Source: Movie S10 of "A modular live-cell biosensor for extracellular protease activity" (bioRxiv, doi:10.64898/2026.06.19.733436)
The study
The authors build a sensor that spans the cell membrane and is designed to report cutting by proteases outside the cell. They test versions carrying different cleavage sites, including one aimed at the cell-surface protease ADAM17.

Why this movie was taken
It tests a sensor carrying the TGFα cleavage site in HEK293T cells. mEGFP (cyan in the overlay) is the part outside the cell; FusionRed, FR (magenta), is the part inside and carries a nuclear localisation signal. By design, a cut outside releases mEGFP, and a second cut by γ-secretase frees FR from the membrane. Six conditions, each shown as overlay, mEGFP and FR: top, sensor without a site plus DMSO (left) or PMA (right); middle, TGFα-site sensor plus DMSO or PMA; bottom, TGFα-site sensor pretreated with DMSO (left) or a MEK inhibitor, MEKi (right), then PMA. PMA is a known ADAM17 stimulus; DMSO is the solvent control. DMSO or PMA stimulation is at 0 min. Printed clock -10 to 465 min, 96 frames, about 5 min apart. Scale bars 10 µm.

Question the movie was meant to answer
Does the location or brightness of mEGFP and FR change over time, and does this differ with cleavage site and treatment?

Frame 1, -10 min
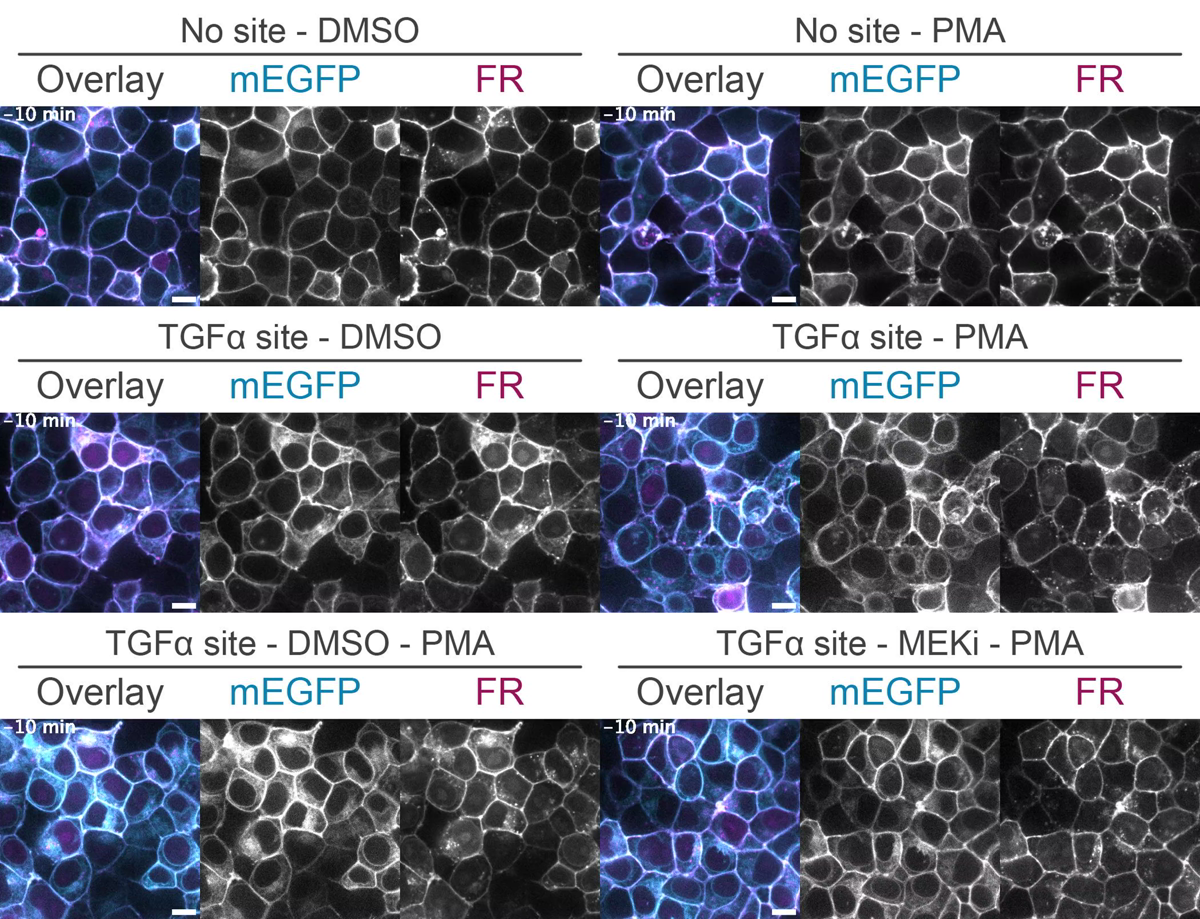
Each HEK293T cell carries a sensor that works as a two-step relay. A protease such as ADAM17 should cut the extracellular stalk and shed mEGFP, then γ-secretase should cut the remaining stub within the membrane and free FR, whose localisation signal takes it into the nucleus. PMA mimics diacylglycerol and activates PKC, which is known to raise ADAM17 activity, partly through MEK-ERK signalling. The no-site sensor tests whether any response needs the cleavage sequence, and MEKi tests how much of it runs through MEK.

Now, before stimulation, much of the sensor is intact at the cell surface, since mEGFP and FR together outline the cell borders in all six conditions. mEGFP also marks the cytoplasm and nuclear rim, probably newly made sensor in the ER and secretory pathway. Scattered FR-rich puncta are probably endosomes or lysosomes, where acidity dims mEGFP more than FR.

The TGFα-site cells are not fully silent: many nuclei already hold faint to moderate FR, whereas most no-site nuclei are dark. This suggests basal, site-dependent cutting, so PMA would act on a system already running slowly. Expression varies widely between cells, so each cell is best compared with itself over time.

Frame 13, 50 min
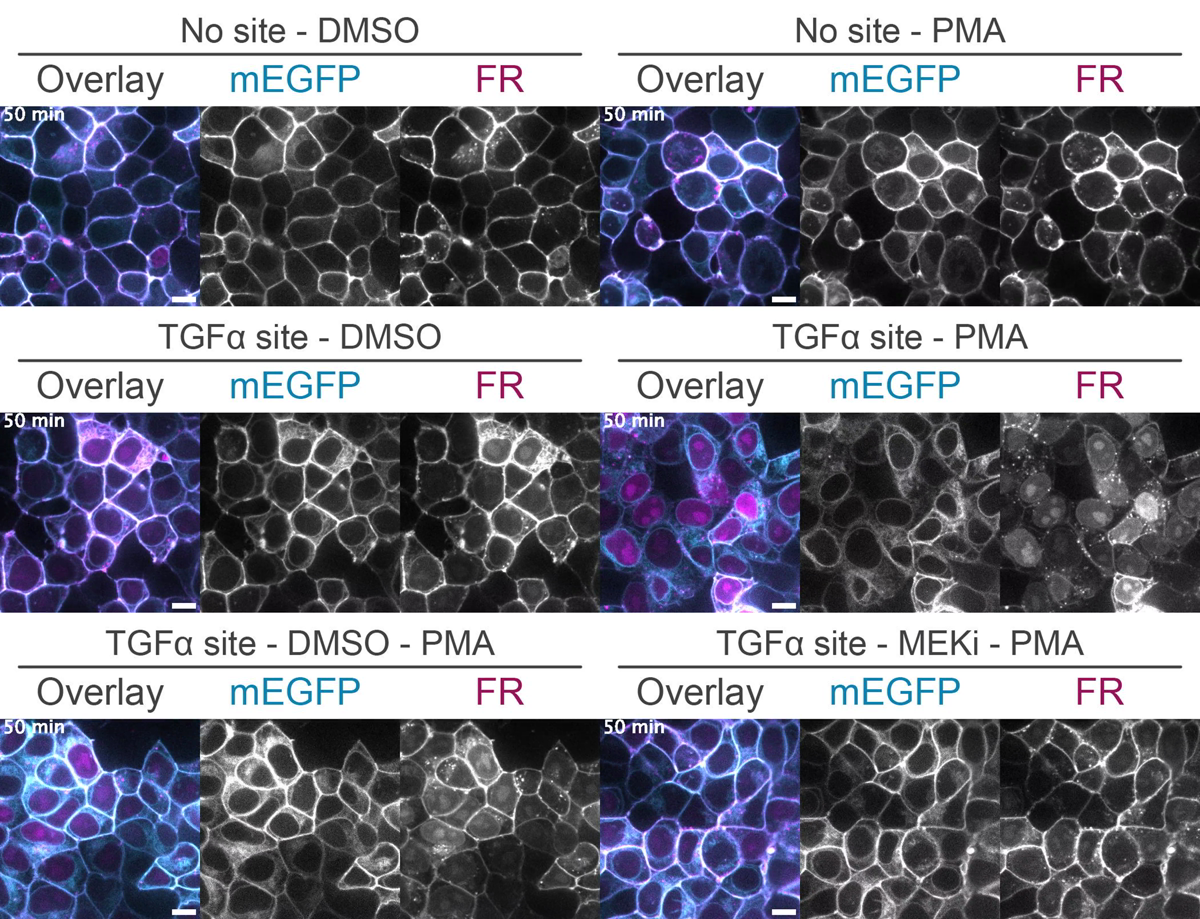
PMA drives the sensor through both cuts, and only where the TGFα site is present. In TGFα-site cells given PMA alone, nuclear FR rises first in a few cells by about 30 min, then in most by 50 min, while FR and mEGFP fade from many cell borders. Loss outside paired with nuclear gain inside fits ADAM17 shedding followed by γ-secretase release. The lag probably covers PKC activation, both cuts and nuclear import. Bright spots within nuclei look like nucleoli, where a basic localisation signal could bind RNA.

The remaining mEGFP marks the nuclear rim and a reticular cytoplasmic pool, probably ER sensor that surface protease cannot reach. No-site cells keep both markers at their borders under PMA, so general PMA-induced endocytosis is an unlikely cause.

DMSO-pretreated cells respond more weakly, with modest nuclear FR and much border mEGFP retained. MEKi-treated cells keep intact borders and mostly dark nuclei, suggesting that MEK contributes to cutting, though this early difference needs time to confirm.

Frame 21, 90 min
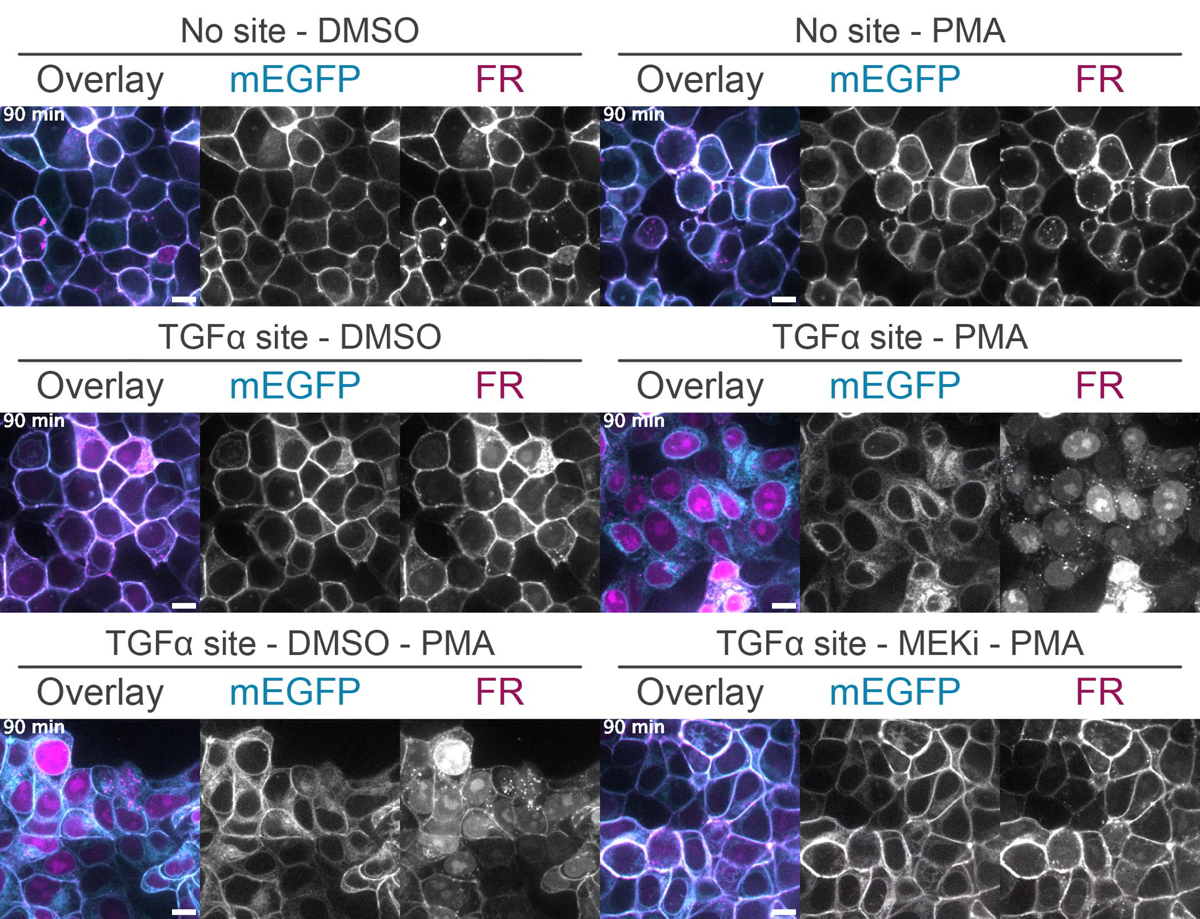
PMA-driven cleavage has now cleared most of the surface in TGFα-site cells given PMA alone: most borders have lost both markers, while FR stays concentrated in nuclei and nucleoli and mEGFP persists in the nuclear rim and reticular ER. FR does not linger at the borders after mEGFP goes, so cut stubs do not build up there. γ-secretase probably clears them: in a companion movie of this study, TGFα-site cells pretreated with the γ-secretase blocker DAPT lose border mEGFP under PMA but keep FR at the membrane.

The DMSO-pretreated cells are catching up. Their nuclear FR has roughly doubled, yet many borders still hold mEGFP, so surface loss runs behind the group given PMA alone. One cell at the colony edge shows the import directly: its nucleus stays in view and brightens steadily from 50 min, becoming exceptionally FR-bright, probably from high expression.

MEKi-treated cells still keep strong borders and mostly dark nuclei, strengthening the case that PMA acts largely through MEK here. Two adjoining ones round up, and one fills evenly with FR, probably as its nuclear envelope opens for mitosis. Two no-site cells under PMA have likewise been round, without a nuclear outline, since about 50 min, and keep both markers at their edges. Both DMSO-only groups change little.

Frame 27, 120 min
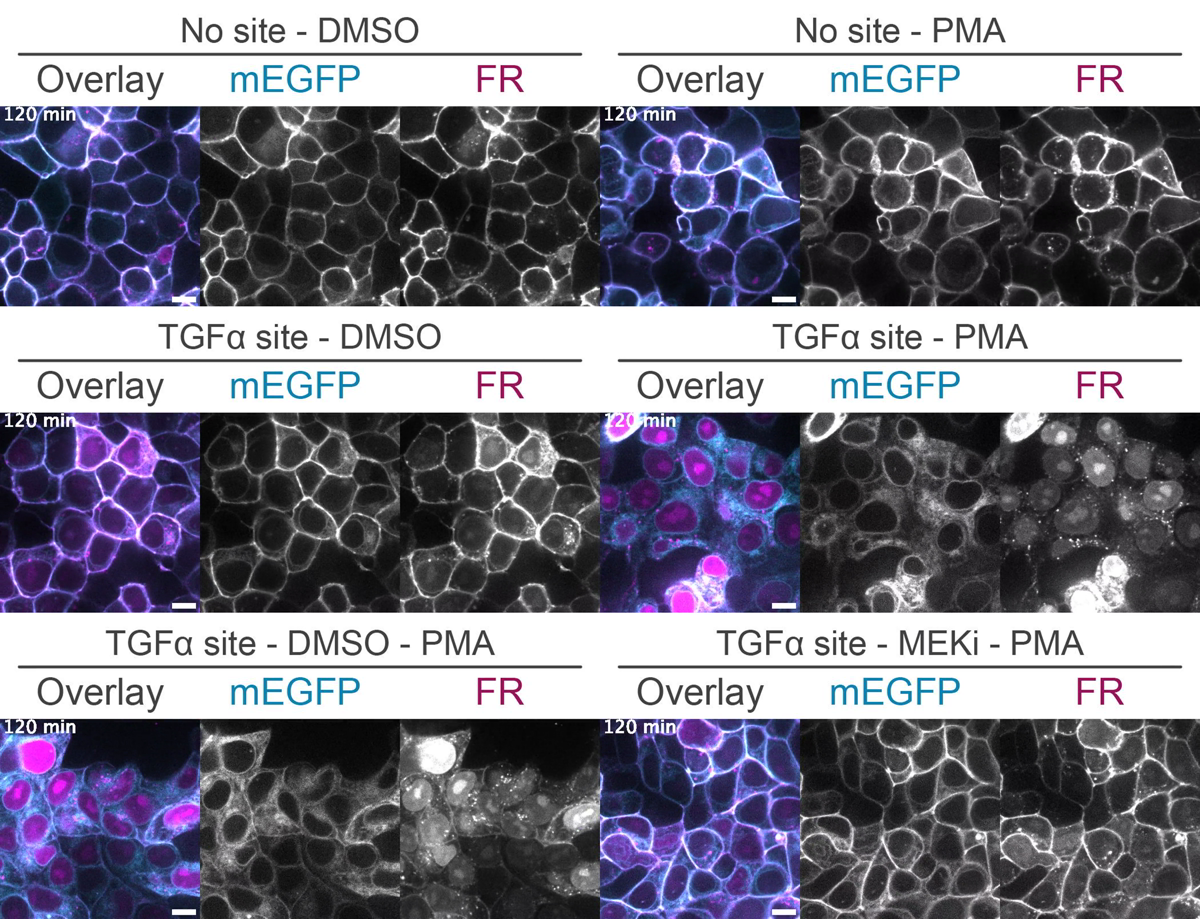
The PMA response is now close to a plateau. TGFα-site cells given PMA alone still lack clear mEGFP or FR borders, while FR stays in nuclei and nucleoli and mEGFP in the reticular, ER-like pool. Any new sensor reaching the surface is probably cut soon after arrival; in HEK293 cells, PMA-induced ADAM17 shedding was found only at the cell surface (PMC5059621). Some very bright cells enter at this field's edges, so they are not new bursts of cleavage.

DMSO-pretreated cells now nearly match this state, with few clear borders and FR-bright nucleoli. Their FR-rich puncta remain prominent, perhaps endolysosomes holding internalised sensor or cut stubs.

Cells divide with and without MEK inhibition. In the no-site group under PMA, one of the two rounded cells lengthens by 110 min, pinches by 115 min and is two cells by 120 min, with both markers on both daughters. In the MEKi group, one of the two rounded cells splits by 105 min and its neighbour begins to rebuild a folded nuclear outline by 120 min. FR is spread evenly through these MEKi cells, as expected once the nuclear envelope has opened, so their moderate FR need not mean a general release. Other MEKi-treated cells keep strong borders. Both DMSO-only groups remain largely unchanged.

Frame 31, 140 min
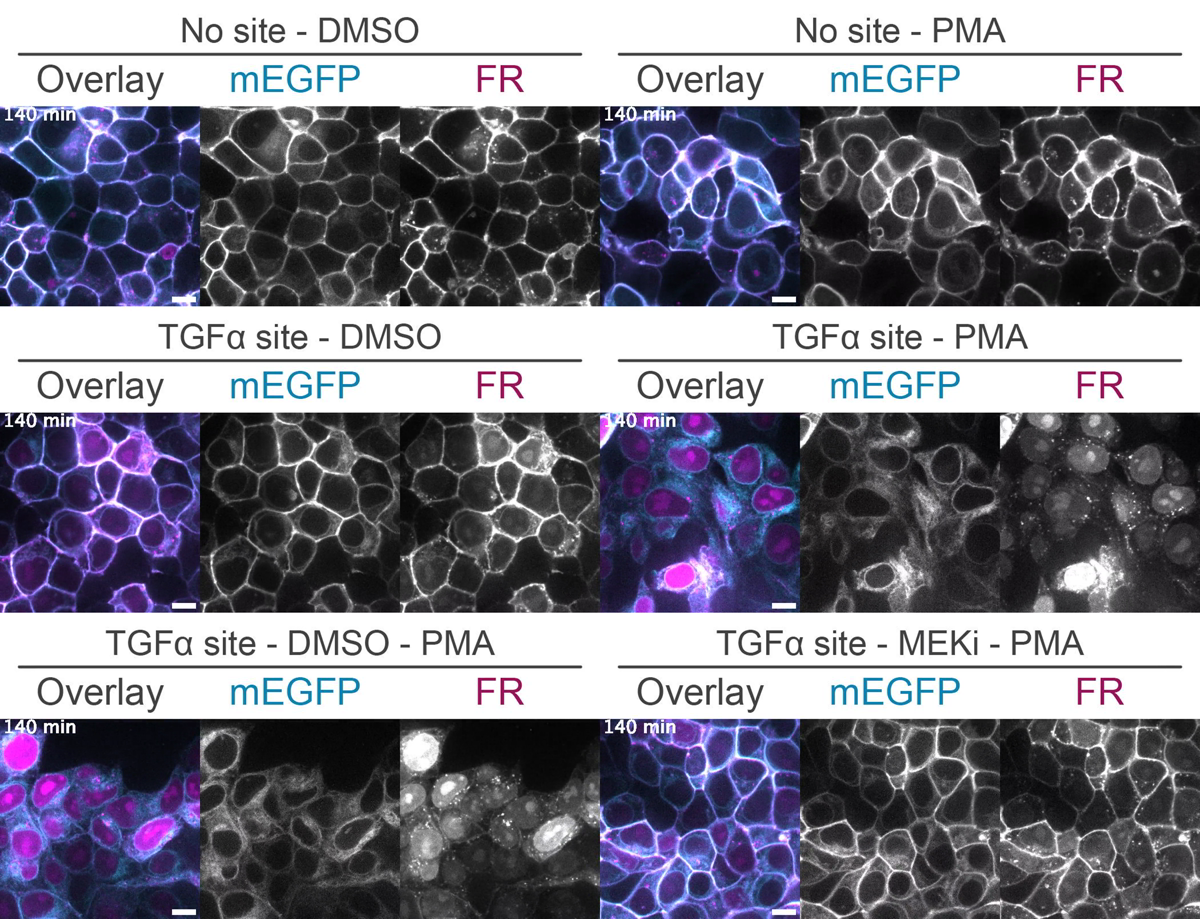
The clearest new event is a second cell division in the no-site group under PMA. The remaining rounded cell, with no visible nucleus, lengthens by 130 min, pinches at its middle by 135 min and appears as two cells by 140 min. It had been round since about 50 min, so its mitosis was slow, roughly 80 to 85 min. Both daughters keep mEGFP and FR together at their surfaces, so even this remodelling of the membrane does not separate the markers when the site is absent.

The cleavage response itself holds its plateau. TGFα-site cells given PMA alone still lack clear borders and keep FR in nuclei and nucleoli, and DMSO-pretreated cells have lost most of the border signal they still held at 90 min. The very bright nucleus at the edge of the DMSO-pretreated colony is sliding out of the side of the field, so its shrinking outline is not export of FR.

MEKi-treated cells keep both markers at their borders, with only faint to moderate nuclear FR, so blocking MEK still restrains cleavage well past two hours. Both DMSO-only groups keep their borders.

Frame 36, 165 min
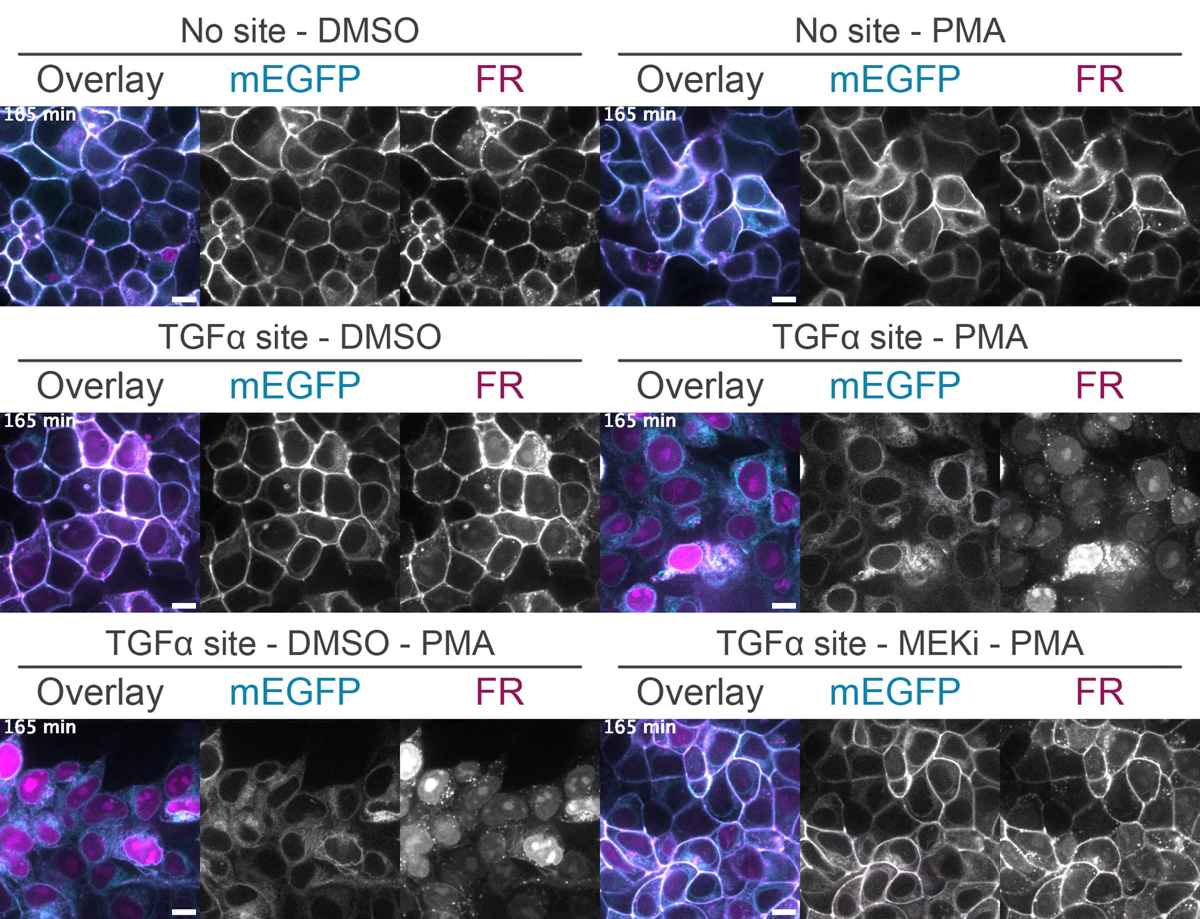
The cleavage response holds its plateau, while a large no-site cell under PMA ends a long rounding, probably by dividing. It has been round without a clear nucleus since the first half hour, and FR-rich vesicles gather near its centre at 140 to 145 min. At 150 min it abruptly blebs and breaks into upper and lower lobes; by 155 min the upper part is a smaller, deeply indented cell, and by 160 to 165 min that cell is smooth and pressed against a neighbour that was already there. A dimmer body lies below, so the second daughter may sit partly out of focus. Both markers stay on all these edges, again showing that remodelling does not release FR when the site is absent.

TGFα-site cells given PMA, alone or after DMSO, still lack clear borders and keep FR in nuclei and nucleoli. The persistent reticular mEGFP probably reflects continuing sensor synthesis or a stable ER pool. Either new sensor is still cut on arrival or little of it reaches the surface; the movie cannot separate these. One FR-bright DMSO-pretreated nucleus becomes irregular, but its cause is unclear.

MEKi-treated cells rearrange and elongate yet retain both markers at their borders, with modest nuclear FR. Both DMSO-only groups keep their borders.

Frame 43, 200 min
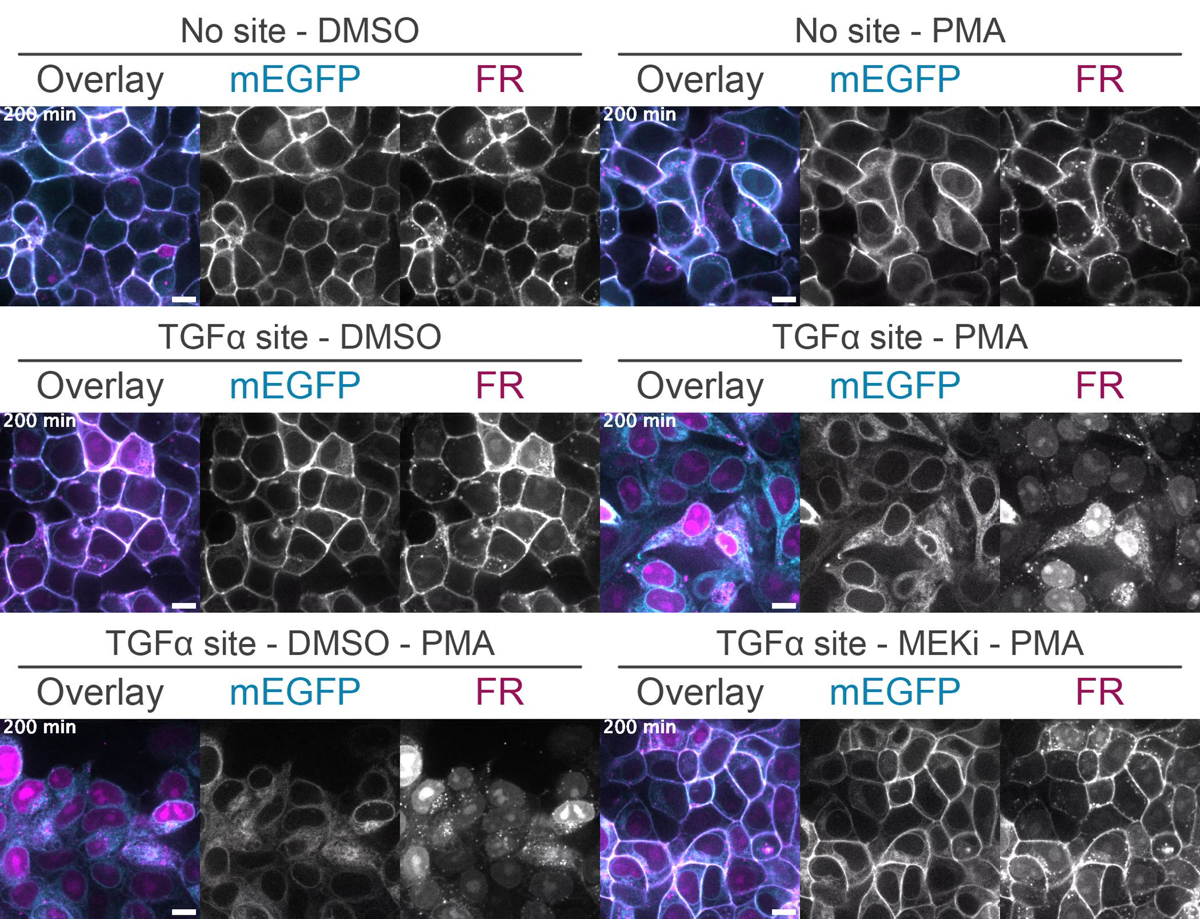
The plateau persists, and the apparent new FR source in TGFα-site cells given PMA is probably a nucleus coming into view. Beside the very bright cell, a neighbour first shows only reticular mEGFP and FR-rich cytoplasm, then from 180 to 185 min an FR-filled nucleus with an mEGFP rim. This change could include fresh import, but the simultaneous appearance of the rim favours movement into the focal plane. The reverse probably happens after DMSO pretreatment, where one bright nucleus gives way to reticular mEGFP and FR puncta.

Borders in both groups remain largely cleared although reticular mEGFP persists, so surface sensor is not being replaced faster than it is lost.

No-site cells under PMA spread, and a bright pair loosens its contacts with neighbours; both markers stay at their edges, so remodelling of adhesion does not release FR either.

MEKi-treated cells also rearrange but keep their borders. More of their nuclei now hold modest FR, some with visible nucleoli, than before stimulation. TGFα-site cells in DMSO show a similar small rise while no-site nuclei stay dark, so this fits slow basal cutting at the site rather than escape from the inhibitor. Both DMSO-only groups keep their borders.

